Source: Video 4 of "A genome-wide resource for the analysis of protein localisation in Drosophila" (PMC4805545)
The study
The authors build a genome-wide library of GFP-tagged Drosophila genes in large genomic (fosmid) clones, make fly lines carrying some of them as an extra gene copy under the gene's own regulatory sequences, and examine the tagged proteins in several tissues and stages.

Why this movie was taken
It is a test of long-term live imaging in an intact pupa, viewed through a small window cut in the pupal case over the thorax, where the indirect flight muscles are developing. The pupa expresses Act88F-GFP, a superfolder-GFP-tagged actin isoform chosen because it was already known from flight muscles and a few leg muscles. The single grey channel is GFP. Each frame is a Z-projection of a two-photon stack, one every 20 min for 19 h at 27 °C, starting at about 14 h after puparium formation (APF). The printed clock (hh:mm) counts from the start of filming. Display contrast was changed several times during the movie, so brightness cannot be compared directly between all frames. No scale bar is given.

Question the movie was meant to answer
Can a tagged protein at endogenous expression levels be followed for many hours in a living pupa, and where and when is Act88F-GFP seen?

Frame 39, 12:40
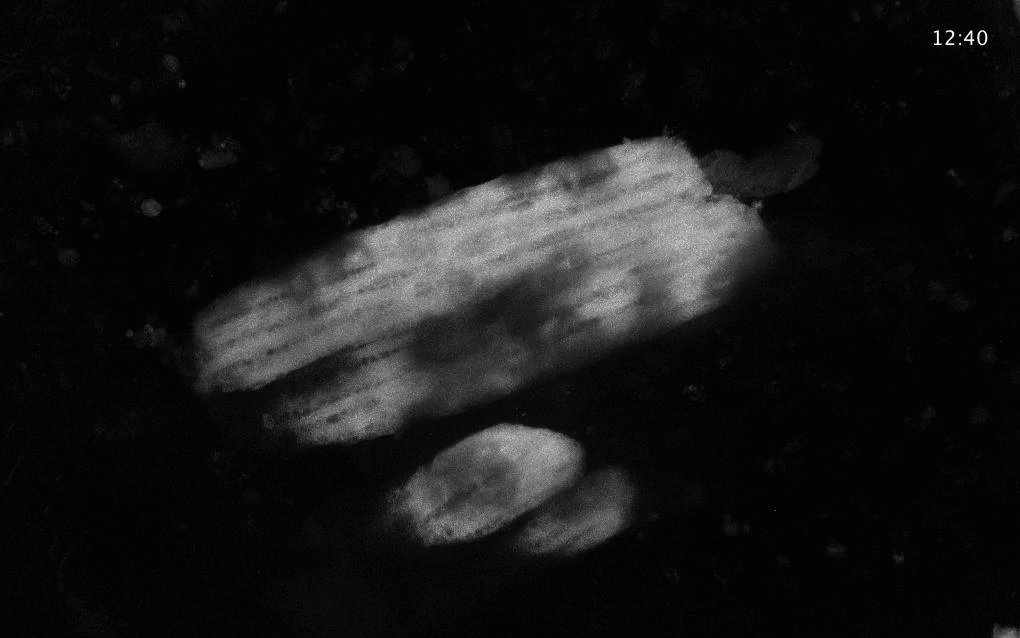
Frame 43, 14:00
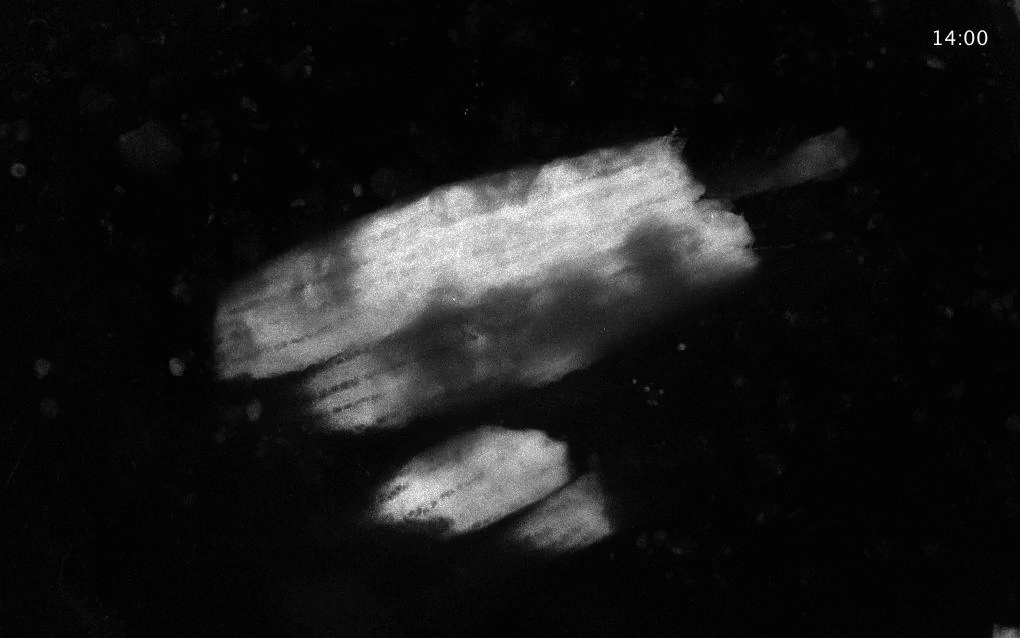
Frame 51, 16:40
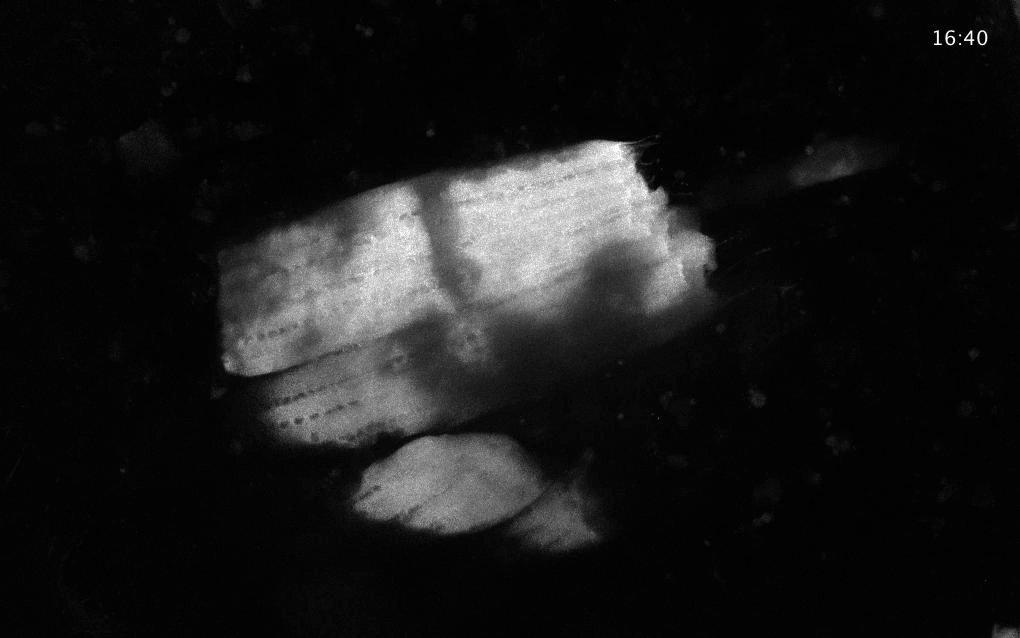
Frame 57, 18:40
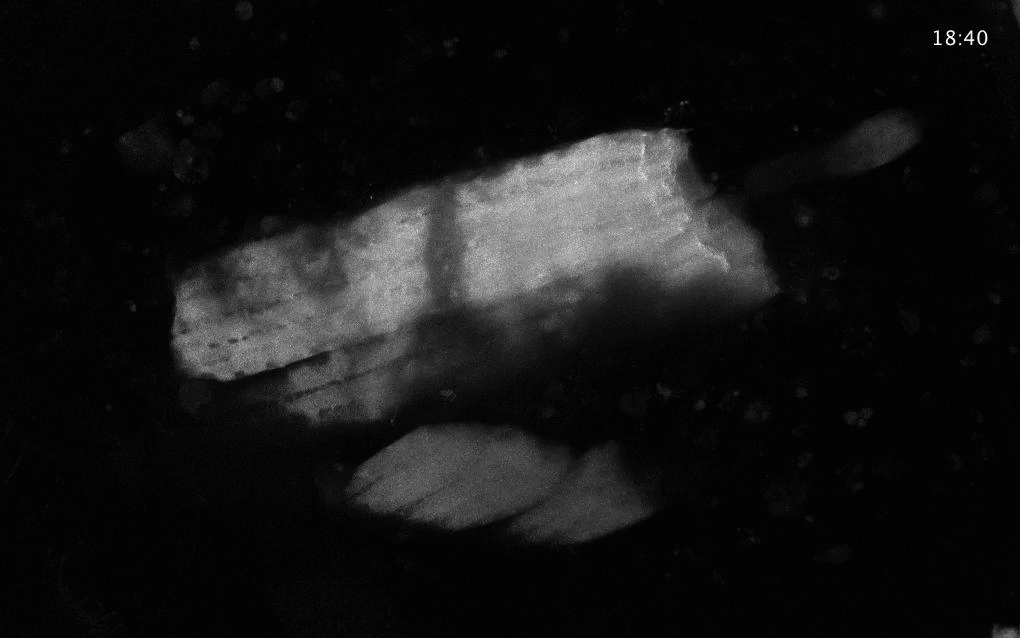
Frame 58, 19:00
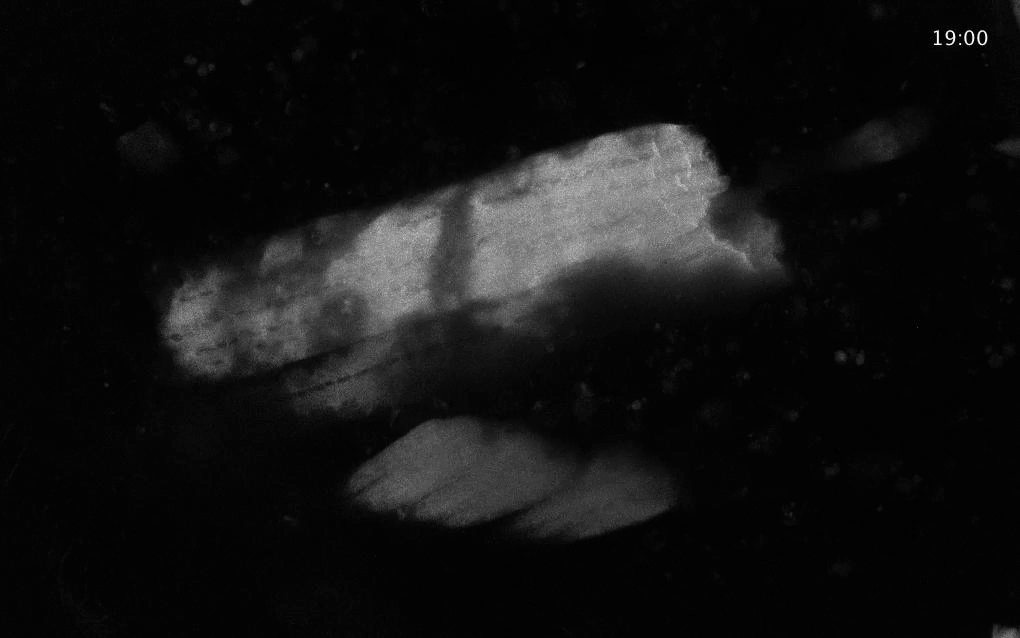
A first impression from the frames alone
Re-elongation is several times faster than compaction and accelerates suddenly. Seen: the upper fibre shortens by roughly a fifth over about 6 h (10:00–16:00), holds, then lengthens by roughly 25–30% by 19:00, most of it after 17:40. Both ends move apart around an overlying dark band that stays nearly fixed, so drift is not enough. Established: flight muscles compact, are shortest near 30 h APF, then regrow. Inference: a gain this abrupt looks more like release or yielding of a loaded system (tendon extensions giving way, elastic recoil, or outside stretch by the thorax) than slow growth by adding material; the narrowing far end and dimming fit stretching.

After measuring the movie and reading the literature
Flight muscles lengthen again after maximal shortening
In two living fly pupae the developing flight muscle shortens to a minimum about 16 hours into filming and then lengthens quickly, the known start of its growth, but these movies cannot tell whether the first hours are true growth or mainly a change of shape.

What the claim needs and this movie cannot give comes first: three-dimensional length and volume, sarcomere counts, a tendon marker and a force test during the fast hours. Without them the cause stays open.

What is seen is a real reversal. In one upper dorsal longitudinal fibre, length falls from 628 px at 10:00 to 456 px at 16:00, pauses, and reaches 582 px at 19:00, a gain of 28%. Both ends part around a nearly fixed dark band, so drift is excluded. Two lower muscles in the same pupa also lengthen, 3 of 3 measured. A second pupa turns at the same clock time, 1 of 1 opened.

The speed claim is narrower than stated. Lengthening averages 1.7 times the compaction rate, and 2.7 times only in the last hour. The acceleration lies mainly at the right end, 8 to 54 px/h, against 22 to 29 px/h at the left. There the edge is doubled and a neighbouring slip moves along, so tissue movement or tilt may contribute. In the second pupa the left end shows no late jump and keeps moving outward for over four hours, but that movie's stack range changes at the turning point.

The event is known. Maximal compaction at 30 h APF with elongation after it is published, as is growth from about 150 to 480 um by 48 h with added sarcomeres, about 20 um/h on average. With the figure's scale bar this fibre gains roughly 23 um/h, and roughly 37 um/h in the last hour (approximate scale). Ordinary growth can account for the mean, less clearly for the last hour.

One measurement goes against growth alone. From frame 53 to 58 the fibre lengthens 20% and narrows 12%, so its projected area rises only 5%. That looks like a change of shape, which relaxation, rearrangement, stretch or tilt could all give. The first reader's specific versions fare unevenly: a yielding tendon should let a tensed muscle shorten (inference), and outside stretch is opposed in the second pupa by a bristle cell that stays in place while the fibre extends towards it (by eye). Relaxation with tendon recoil remains possible.

The source paper prints stills at 15:40 and 19:00 that show the lengthening; the passages read do not mention it.

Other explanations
1. Tendon extensions yield (about 0.03). Yielding under tension should shorten the muscle, not lengthen it (inference); tissue tension is high at 30 h (laser cuts). No tendon marker in this movie.
2. Relaxation with recoil of stretched tendon extensions (about 0.2 as a contributor). For: narrowing at nearly constant projected area in frames 53-58. Against: in Video 6 the left end moves for over 4 h without a brief fast step. No force test exists in these movies.
3. Outside stretch by the thorax (about 0.1). For: right-side neighbours move right together in the main movie. Against: in Video 6 a large bristle cell near the right end stays in place by eye from 15:00 to 19:00 while the fibre extends towards it.
4. Tilt or depth (about 0.2 as a contributor, 0.05 as the main cause of the gain). A 28% gain from tilt alone needs about 39 degrees of initial tilt. Fibre angle does change by several degrees, and Z-projection hides depth, so this cannot be excluded for the last hour.
5. Edge reading (about 0.1 for the sudden step). The right end has a bright line and a dim apron; settings differ by 10-20 px. The left end is sharp.
6. Drift: excluded for the main movie.

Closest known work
Nearest: PMC6005683 (opened, passages read). Same event: compaction to about 150 um, then after 32 h 3-fold growth by 48 h, sarcomeres added at constant length, tendon extensions shrinking, weak contractions from 30 h. Different: fixed time points.
PMC6453563 (opened, passages read): states maximal compaction at 30 h and elongation thereafter; high recoil when tendon is cut at 30 h. No cut during elongation in the passages read.
PMC7815313 (opened, passages read): 270 um at 24 h, 220 um at 32 h, 2.5 times longer by 48 h at similar diameter. Its similar diameter over 16 h differs from the 12% narrowing seen here over under 2 h.
PMC11081514 (opened, passages read): bruno1, compaction and twitching.
Left as new: only a 20-min live length and width curve across the turning point, in one pupa; not seen in the passages read.

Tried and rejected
My first version said projected area rises about 15%, as evidence against stretch; per-frame widths show that most of that precedes frame 54 and only 5% falls in the fast phase, so the argument was withdrawn and the verdict changed from 'not supported' to 'cannot tell'. Drift was rejected. Registration of the left polygonal cell failed (scores 0.2-0.67, offsets at the search limit) and is not used; the matching did recover an imposed shift of the right-slip box up to 1 px. One script crashed in its drift part and was redone. Video 6 right-end and total lengths were unreliable by threshold; its left end only is used. Dimming was rejected.

